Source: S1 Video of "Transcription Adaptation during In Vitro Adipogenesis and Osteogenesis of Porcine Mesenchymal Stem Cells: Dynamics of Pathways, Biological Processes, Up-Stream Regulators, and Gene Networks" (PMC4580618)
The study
The authors take mesenchymal stem cells from the back fat (ASC) and femur bone marrow (BMSC) of pigs, induce them to become fat-like or bone-like cells in culture, and use microarrays at 0, 2, 7 and 21 days to follow gene expression.

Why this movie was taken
It shows the behaviour of living cells alongside the gene expression data. Freshly isolated ASC are filmed in a 24-well plate, in a flat (2D) culture. Osteogenic medium is added at the beginning of day 6 of culture and cells are followed to the end of day 8. Pictures were taken every 10 min and play at 2 per second. No fluorescent marker is mentioned. Title cards, such as the opening "Day 6" card over a photo of a building, are not data. The video also contains still pictures stained with Alizarin Red S (a red stain for calcium deposits) after 14 days of differentiation; the last is labelled 400x with a 200 µm scale line. The scale of the time-lapse is not given.

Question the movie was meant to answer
How do pig ASC move and arrange themselves once osteogenic medium is added?

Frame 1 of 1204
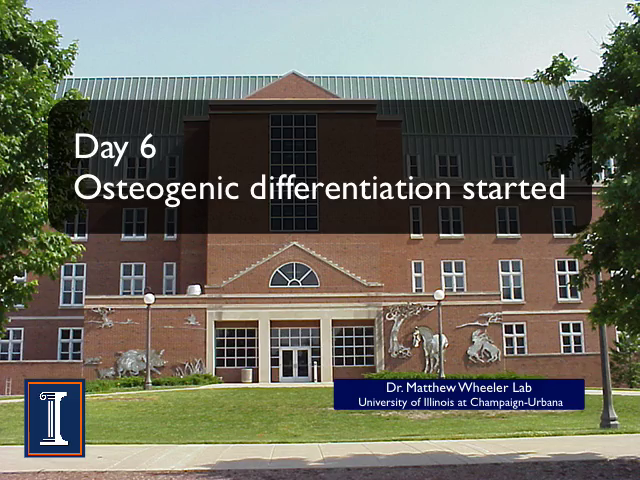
The system is a population of stromal cells from pig back fat, which include multipotent mesenchymal stem cells that can become fat-like or bone-like. On flat plastic, such cells typically spread into spindle shapes, pull themselves along with actin-driven protrusions and integrin adhesions, and divide until they crowd one another. Osteogenic medium usually combines dexamethasone, ascorbate and β-glycerophosphate, though the recipe is not given here. In other mesenchymal cultures, dexamethasone helps induce the RUNX2-led bone programme, ascorbate supports collagen folding and secretion, and alkaline phosphatase frees phosphate from β-glycerophosphate for mineral. Gene expression can shift within hours to days, whereas calcium deposits generally take weeks, so days 6 to 8 should capture early behaviour rather than mineralisation.

The experiment asks whether the cells keep migrating as individuals, align into sheets, or gather into clusters. Clustering would be plausible, since dense cell contact and shared matrix often precede bone-like nodules, but it remains to be seen.

For now, the only information on the cells' state is the card's statement that osteogenic differentiation starts on day 6. No cells are visible, so their density, shape and motility at induction cannot yet be judged.

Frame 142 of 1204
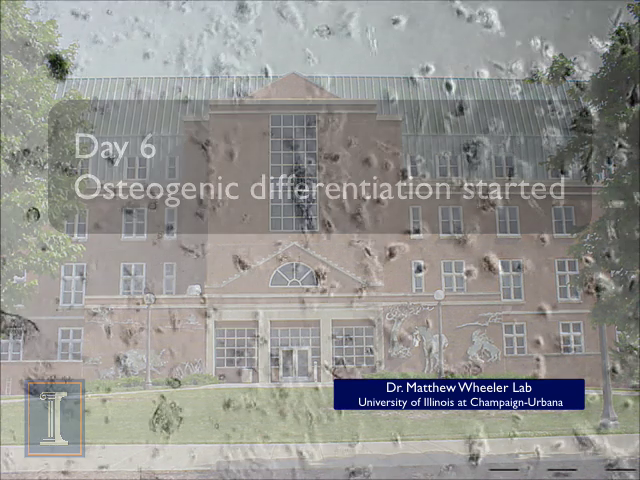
The stromal cells come into view for the first time, and at the start of induction they seem to be a scattered population rather than a closed sheet. Many small, compact or irregular bodies lie separately on the plastic with open space between them, and a few darker clumps suggest that some cells, or cells with debris, are already gathered. Compact bodies could be cells that have pulled in their protrusions to move or divide, loosely attached cells, or dead cells left over from isolation; thin, well-spread cells could be present but hidden, because the fading title card still covers the field.

If that spacing is real, the cells have room to migrate, and any later clusters would have to form by cells moving together or dividing in place. Nothing about motility or the response to osteogenic medium can be read yet, since this is a single view of the culture.

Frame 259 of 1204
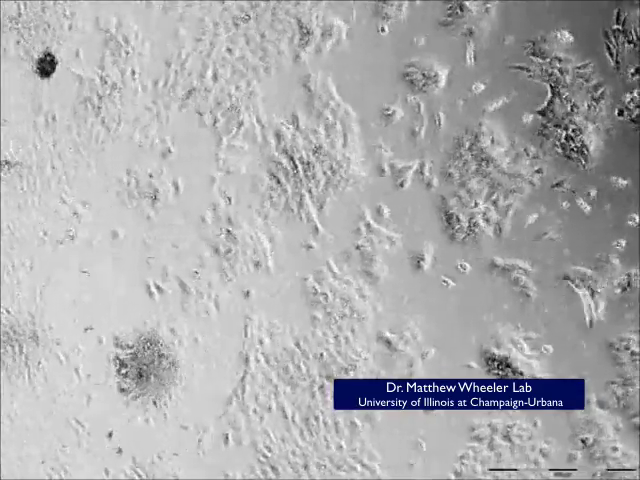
The stromal cells are gathering into islands: loose cells and small groups have joined into broad patches separated by bare plastic. Many cells within the patches lie elongated and roughly parallel, notably in the central island, which persisted and broadened. Migration and merging explain most of this, because neighbouring groups on the darker side of the field fused while the share of plastic covered by cells hardly rose; division may add cells, but I cannot resolve any mitoses.

The groups are not fixed. Near the lower left, two loose clumps merged and then drew in within three frames to a compact, smooth-edged mass with a trailing strand of cells. The mass loosened, the strand then pulled back onto it just as quickly, and the whole relaxed again into a disc with a ragged edge. These repeated cycles of fast tightening and slower spreading suggest a contest between actomyosin tension and cadherin contacts, which pull cells together, and integrin adhesion, which spreads them on the plastic. The dense body at the upper left hardly changes, so it may be inert debris or a tight aggregate.

Dark areas probably reflect piled-up cells rather than mineral. Without an uninduced control, the osteogenic medium cannot be credited with the clustering.

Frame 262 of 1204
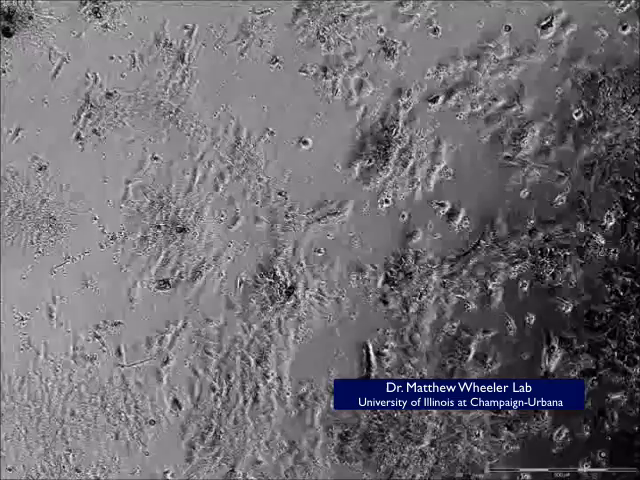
The culture did not rearrange this much in the interval: nearly every island, strand and loose cell is replaced within three frames, between one and three 10-minute pictures at the usual pace, far too fast for crawling mesenchymal cells. The movie has evidently cut to another field or a later recording, so cells cannot be followed across this point, and the apparent rise in density is not evidence of growth or recruitment.

The new view still supports the same organisation. The stromal cells form patches and broad bands with bare plastic between them, and some patches have a dense core with elongated cells splayed around it, like a rosette. Such a form could arise if cells converge on a contractile centre, or if they crawl outward from an aggregate; only later frames can tell which. Scattered rounded, bright cells may be dividing, detaching or dying. The deeper shade on one side follows uneven illumination, so it does not indicate mineral.

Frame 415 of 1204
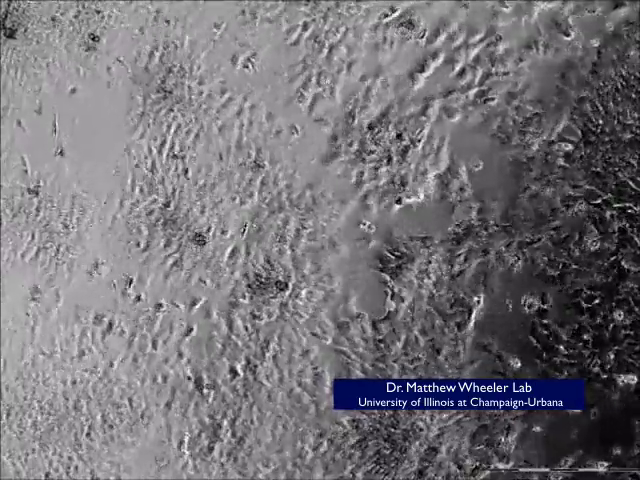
The stromal cells are now closing up into a nearly continuous sheet, as islands spread and join across the plastic. Elongated cells lie in roughly parallel streams where bare gaps separated the patches, probably because crowded cells align with their neighbours. Spreading may explain much of the added cover, but division could contribute, and I cannot resolve it.

The rosette question is partly answered: an aggregate in the upper left part of the field first tightened into a dark clump, then loosened as cells splayed outward and blended into the sheet. Other dense patches also flattened, though the central rosette keeps its core. Adhesion and crawling therefore seem to be winning over contraction here.

The sheet is not settled. Late in the interval, gaps with sharp, scalloped edges opened near the centre, where cells had just lain. This suggests that actomyosin tension pulled weakly attached regions back, though I cannot measure force. The cells are one day into induction, and nothing identifies mineral.

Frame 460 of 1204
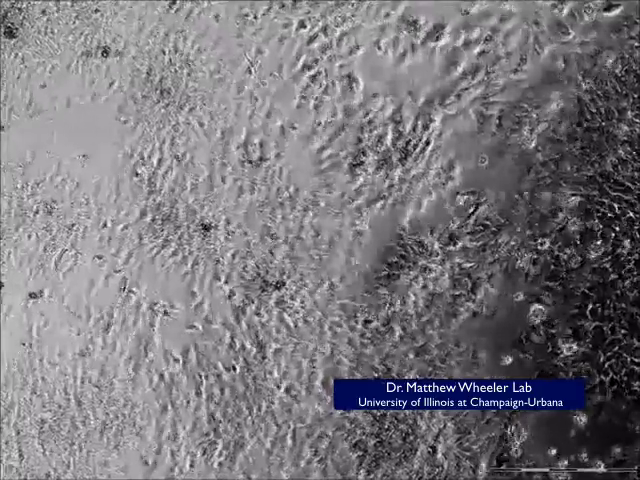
The stromal sheet keeps remodelling, with gaps opening and closing rather than the cells settling into confluence. The scalloped gap near the centre was partly refilled: cells spread into its lower lobe and narrowed the rest to a diagonal strip. Over the same period, the gap on the darker side widened as a sharp, bright cell edge drew back toward the banner, then that edge softened and cells began to re-enter. A smooth opening also appeared in the upper sheet. This back-and-forth fits local imbalance between actomyosin contraction and integrin-based crawling, though changing adhesion to the matrix could do the same.

The central rosette's core is now looser, and its outer cells merge with their neighbours, which weakens the idea that it is condensing into a stable nodule.

A rounded, bright cell in the dark gap stayed round through most of the interval, then looked rougher and more granular. I see no division into daughters; it may be poorly attached or dying.

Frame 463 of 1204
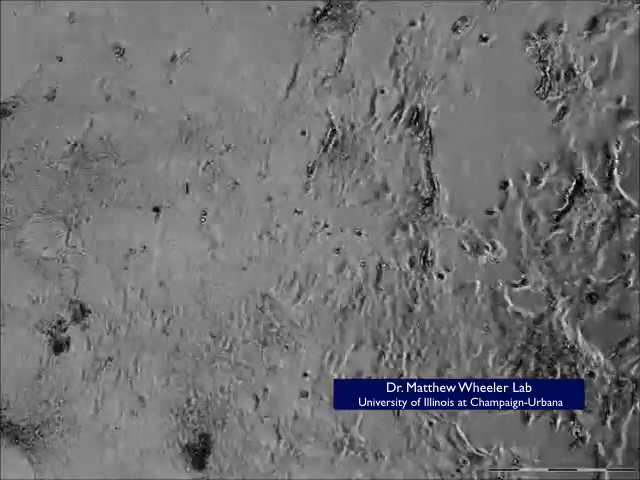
The culture did not remodel this far in one interval: almost every gap, stream and rounded cell is replaced within three frames, so the movie has cut again to another field or a later recording. The looser cover here therefore cannot be read as the previous sheet retracting or losing cells.

In this view the stromal cells combine a thin, low-contrast layer of elongated, roughly parallel cells with thicker cords and dense clumps. On the darker side, cords run along the margins of smooth open areas, and one small rounded opening has a sharply defined rim. Cells probably bundle at such edges when actomyosin tension pulls them together while their ends stay anchored, but cells piling up as they crawl could look similar.

Several compact dark aggregates sit within or beside the thin layer, some with a granular fringe. They may be cell condensations or debris; darkness alone does not indicate mineral. Later frames must show whether they gather cells or disperse.

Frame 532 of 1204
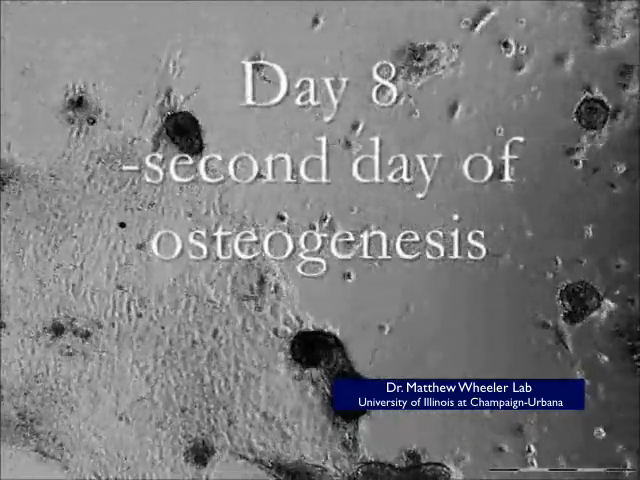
The stromal sheet is now failing under tension, and its cells are being drawn into compact aggregates. On the darker side, cords and patches first shortened into separate islands, then rounded up. Much of the central sheet then cleared within three frames, leaving a dense mass and thick cord along the new margin, with bare plastic beyond; soon after, further dense cords appeared along the lower edge of the view. Such speed points to a contractile sheet losing its anchorage and recoiling, rather than cells crawling individually. Actomyosin probably supplies the pull, while cell contacts and shared matrix transmit it.

The upper aggregate compacted and moved toward the remaining sheet, drawing a short tail with it, so it is probably being pulled by attached cells. Elongated cells beyond the retracting edges still hold their layer, and small bodies stay behind on the plastic.

Contraction dominates in this field, which the overlaid label places on day 8. In human mesenchymal cell sheets, condensation depends on the Rho kinase ROCK and starts before any osteogenic medium is added (PMC8470239), so the medium need not be the cause. The aggregates could precede bone-like nodules, but weakened adhesion or culture stress could also cause the peeling. Their darkness fits thickness and does not show mineral.

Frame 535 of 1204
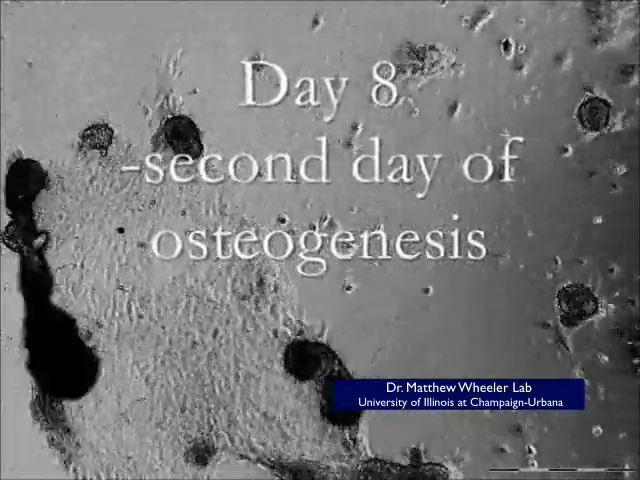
The remaining sheet now has a second dense margin, on the side opposite the earlier retraction. Within three frames, half an hour at most at the stated picture rate, a thick, opaque cord with a bulbous end replaces the thin layer and small clumps there, with bare plastic behind it. Other aggregates and scattered bodies keep their places, so this is the same field. Crawling could not pile up cells this fast; the layer has probably peeled and rolled inward under stored actomyosin tension. The mass looks too thick to come from the visible strip alone, so it may include tissue from outside the view. A loose piece drifting in is possible, but its lower end appears continuous with the sheet margin.

A nearby ragged clump has also rounded up and moved toward the sheet, and the dense mass on the earlier margin shifts slightly, as expected if attached cells are pulling. Elongated cells between the two margins barely move, so their adhesion still holds. The mass's opacity fits multilayered tissue and does not identify mineral.

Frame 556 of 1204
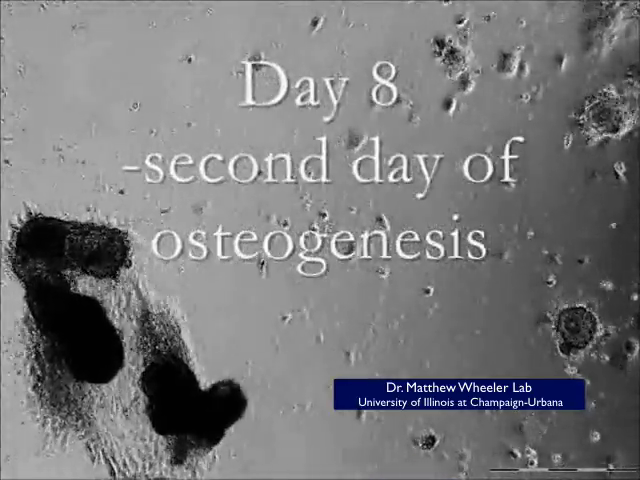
The stromal sheet collapses further in two abrupt steps, then its remnants begin to respread. First the upper margin gives way, carrying its two aggregates down to join the cord on the opposite side; next the margin near the banner recoils, sweeping its mass and the lower cord into one forked clump. Each step is complete within three frames, half an hour at most at the stated picture rate, and leaves bare plastic, as expected if stored actomyosin tension is released when the last anchors fail. The earlier inference that adhesion between the margins was holding proved short-lived: only a narrow strip of elongated cells remains, bridging the masses.

Afterwards the cords' edges soften, spiky protrusions appear around the upper mass, and the clump's tail broadens into a thin, granular fringe. Cells there are probably re-forming integrin adhesions and crawling outward, so they remain motile. A separate aggregate on the darker side also loosens into a ragged disc, though breakdown is possible. The thick masses persist, so respreading is only partial.

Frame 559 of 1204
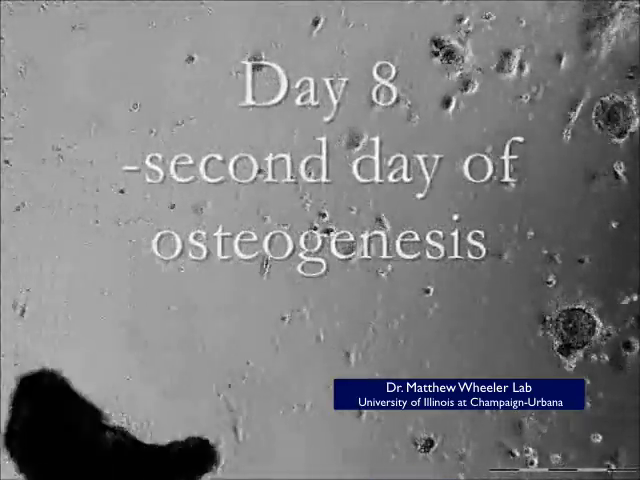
The last anchored strip of the stromal sheet has given way, and its separate masses have been drawn into one opaque body at the lower edge of the view. This happened within three frames, while the cell bodies on the darker side kept their places and changed no more than between other steps; it is therefore the same field, without a long unrecorded gap, and the tissue recoiled as a unit. Actomyosin tension passed through cell contacts and shared matrix probably drove it once too few integrin anchors remained. The body's smooth outline fits contraction, though part of it lies out of view, and fluid drag or drift may have helped move the detached tissue.

The respreading noted earlier was therefore short-lived: its protrusions and fringes did not hold the tissue. Only a few thin streaks remain on the cleared plastic, perhaps stranded cells or matrix.

On the darker side, the ragged upper aggregate has rounded up, so contraction also acts locally there. Neither mass shows mineral or bone commitment.

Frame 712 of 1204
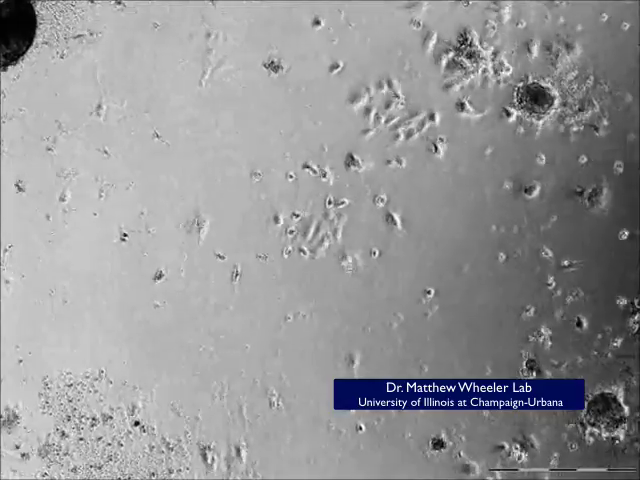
The culture now splits into two behaviours: the collapsed tissue keeps shortening and leaving, while cells it left behind recolonise the plastic. The opaque body draws in its arm and slides out of view, in small sudden steps separated by slow creep, as if remaining attachments give way one after another; this uncovers a granular carpet where it had lain. The granules then stay put, so they are probably adherent matrix, cell fragments or shed material; mineral cannot be excluded or claimed without stain. A second dense body enters from the other end of the same side of the field, with a similar granular patch beside it.

Meanwhile, scattered cells in the centre become two loose colonies of elongated, partly aligned cells. Crawling and division could both contribute, but I cannot resolve mitoses. The cleared plastic thus still supports adhesion, so the peeling was not a general loss of attachment.

The two round aggregates on the darker side shift in different directions, the upper trailing granular material, which argues against simple field drift. They persist as compact bodies, while the ragged aggregate above spreads cells outward.

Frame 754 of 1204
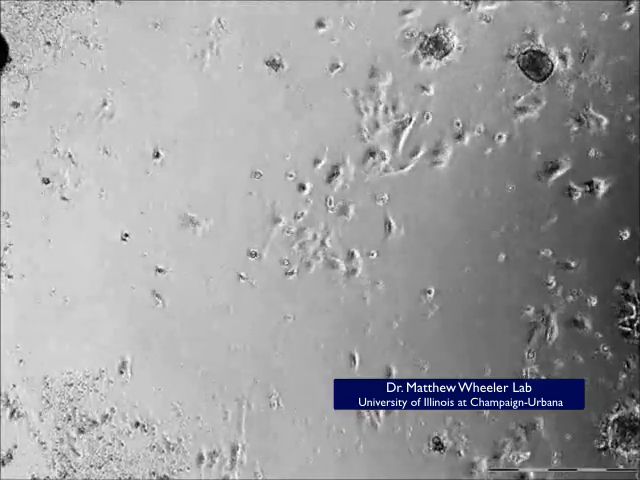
The stromal cells left on the plastic are now moving mainly as individuals, while the aggregates beside them alternate between loosening and tightening. The upper colony changes from short, closely aligned cells into a looser network with a few long, stretched cells, and scattered cells partly bridge the space to the central colony. Isolated cells on the darker side also lengthen and travel. Small rounded bodies nearby keep their places, so this is active crawling rather than field drift; it probably reflects actin-driven protrusion with turnover of integrin adhesions.

The ragged upper aggregate flattens, draws up into a small compact body, loosens, tightens again and ends roughly round with a rough fringe. Its rounded neighbour moves away from its granular patch, alternately showing a fringe and a smooth outline. A few cells appear below it, briefly joined by thin strands, so it may be shedding cells or pulling against them. The opaque body at the field's edge withdraws almost out of view and uncovers a granular carpet like the one left by the first mass, so such material is probably laid down or shed wherever thick tissue rests.

Cohesion and dispersal therefore coexist in the same medium, perhaps because contacts within aggregates pull against their grip on the plastic and neither wins for long.

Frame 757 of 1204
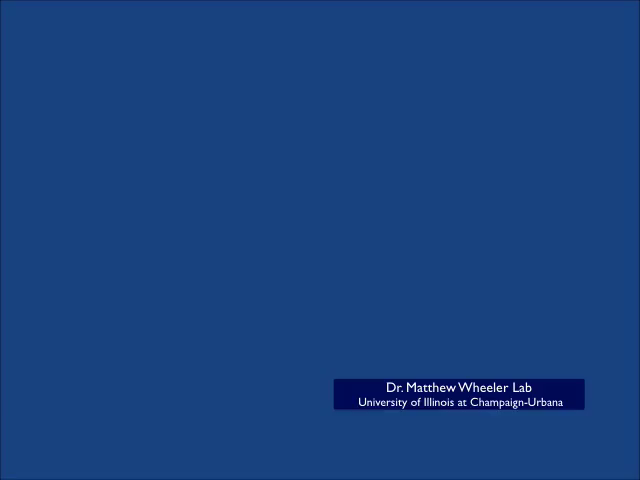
The stromal cells' behaviour cannot be followed here, because a blank card replaces the culture within three frames; their disappearance is an edit, not detachment or death. In the last view, compact aggregates coexisted with elongated cells crawling on cleared plastic, so the culture had reached no stable arrangement when the view ended.

That leaves the main biological question open: whether the contracted aggregates, the dispersed cells or both go on to the bone programme. In other mesenchymal cultures, dense contact and shared collagen matrix often favour mineral deposition, so the aggregates are plausible sites, but their compaction alone does not show commitment. Alizarin Red S staining at 14 days could show whether calcium accumulates in such masses. Even so, it could not trace any deposit back to particular cells seen here unless the same field were followed.

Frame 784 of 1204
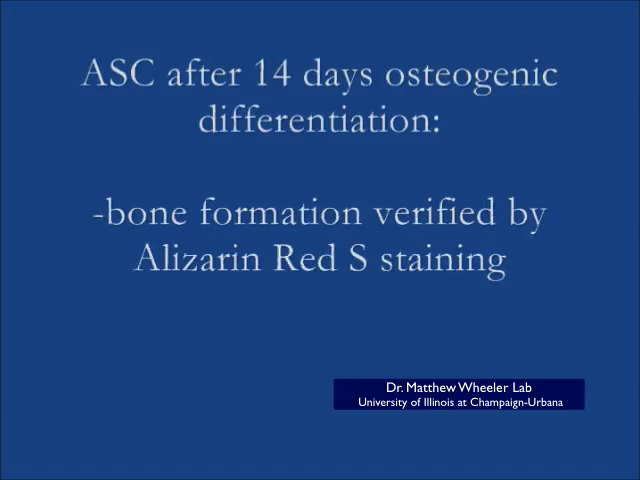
The stromal cells are not in view here; the account jumps to 14 days of osteogenic differentiation, where the card states that bone formation was verified by Alizarin Red S. Counted from induction on day 6, that is about day 20 of culture, so well over a week of behaviour goes unseen. This is long enough for cells in other mesenchymal cultures to lay down collagen, raise alkaline phosphatase and begin depositing calcium phosphate.

The card's claim is broader than the stain allows. Alizarin Red S binds calcium, so it can show mineral but not osteoblast identity or organised bone. Calcium can also precipitate in dying tissue, a real concern if thick, contracted aggregates like those seen earlier have poorly supplied cores. Stain in a matrix among intact cells would favour cell-directed mineralisation; stain confined to dense masses would leave both explanations open, especially without an uninduced control.

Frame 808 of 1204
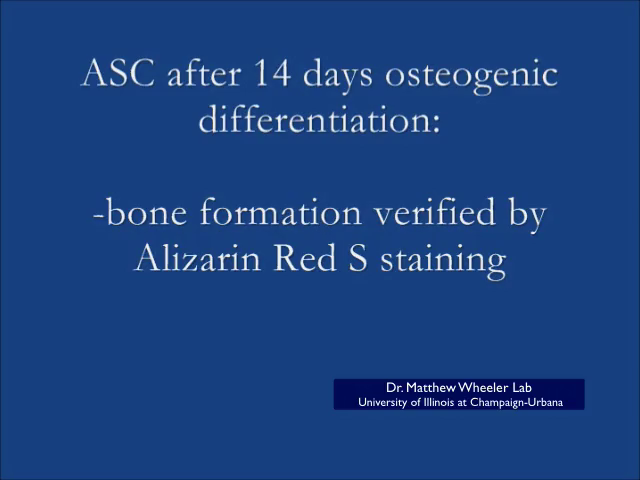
The stromal cells are still out of view: the card announcing the 14-day stain stays unchanged, so this interval adds nothing about how the cells moved, survived or mineralised. The fate of the contracted aggregates and of the cells that recolonised the plastic therefore remains open, and the claim of bone formation still rests on stained pictures not yet shown.

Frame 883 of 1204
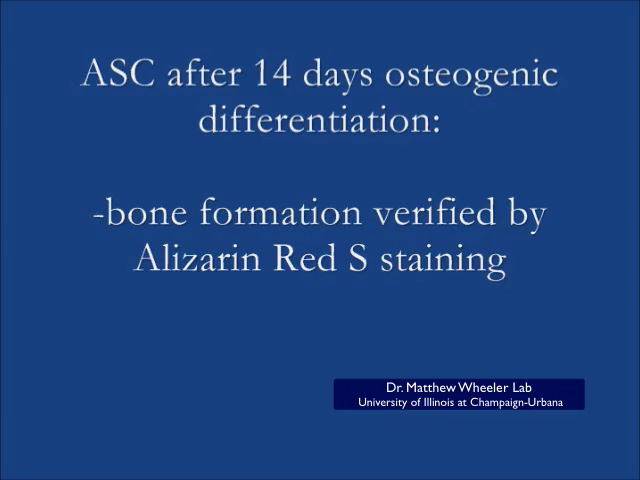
The stromal cells remain out of view, because the card announcing the 14-day Alizarin Red S result is held unchanged through this interval. It spans no culture time, so it says nothing about whether the contracted aggregates or the recolonising cells survived, differentiated or mineralised. The stained pictures still have to show where any calcium lies relative to cells and matrix.

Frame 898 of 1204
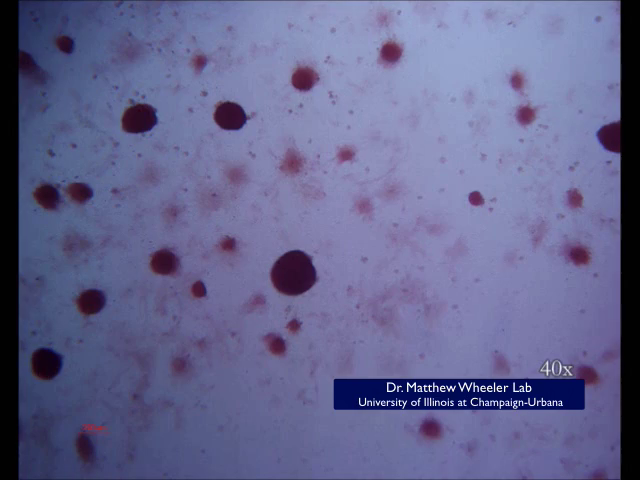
By day 14 of induction, the stromal culture holds calcium mainly in many separate, compact nodules, as the first Alizarin Red S picture shows. This is the movie's first direct evidence consistent with mineral. The nodules vary in size: the largest are smooth and stain almost opaque, whereas many smaller ones stain less deeply and have spiky fringes, perhaps cells or matrix fibres anchoring them to the layer. Small bodies between them stay largely unstained, so the dye is not marking everything, while faint diffuse patches may be early deposits, stained matrix or residual dye.

The pattern supports aggregates as favoured mineral sites, probably because crowded cells concentrate collagen and alkaline phosphatase. Small fringed nodules could grow into large smooth ones, but a single still cannot show that sequence or link them to the filmed aggregates. Thickness also deepens the stain, and calcification of dying cores remains possible, so osteoblast identity and true bone are not established.

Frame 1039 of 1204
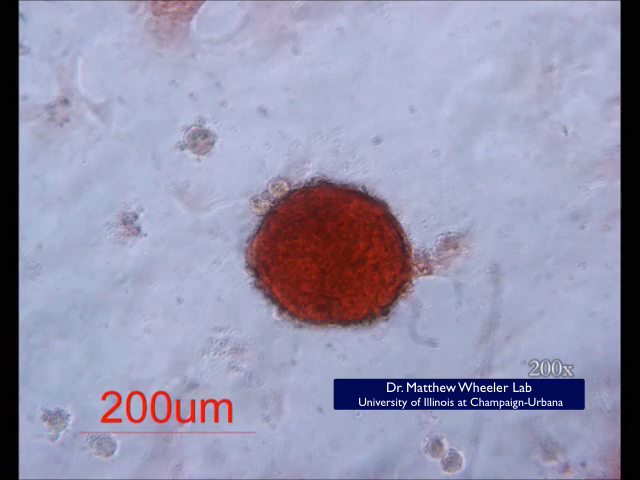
By day 14 of induction, calcium fills much of each large nodule rather than only a small central core. The 100x still enlarges the largest nodule of the 40x picture, matched by its smaller neighbours, and shows it about 270 µm across with stain reaching almost to a thin, darker rim; its earlier near-opacity was therefore partly a matter of low magnification and thickness. The 200x still, apparently of another nodule about 185 µm wide, shows mottled stain, as expected for mineral spread through packed cells and collagen. Both are projections, so an unstained core could be hidden.

Small nodules stain with streaked fringes that run into a faintly stained fibrous layer, probably matrix they are anchored in. Pale, rounded bodies cling to the larger nodule's rim, perhaps cells not embedded in mineral, or dying ones. This extent weakens a core-only account of calcification, but neither viability nor osteoblast identity is shown.

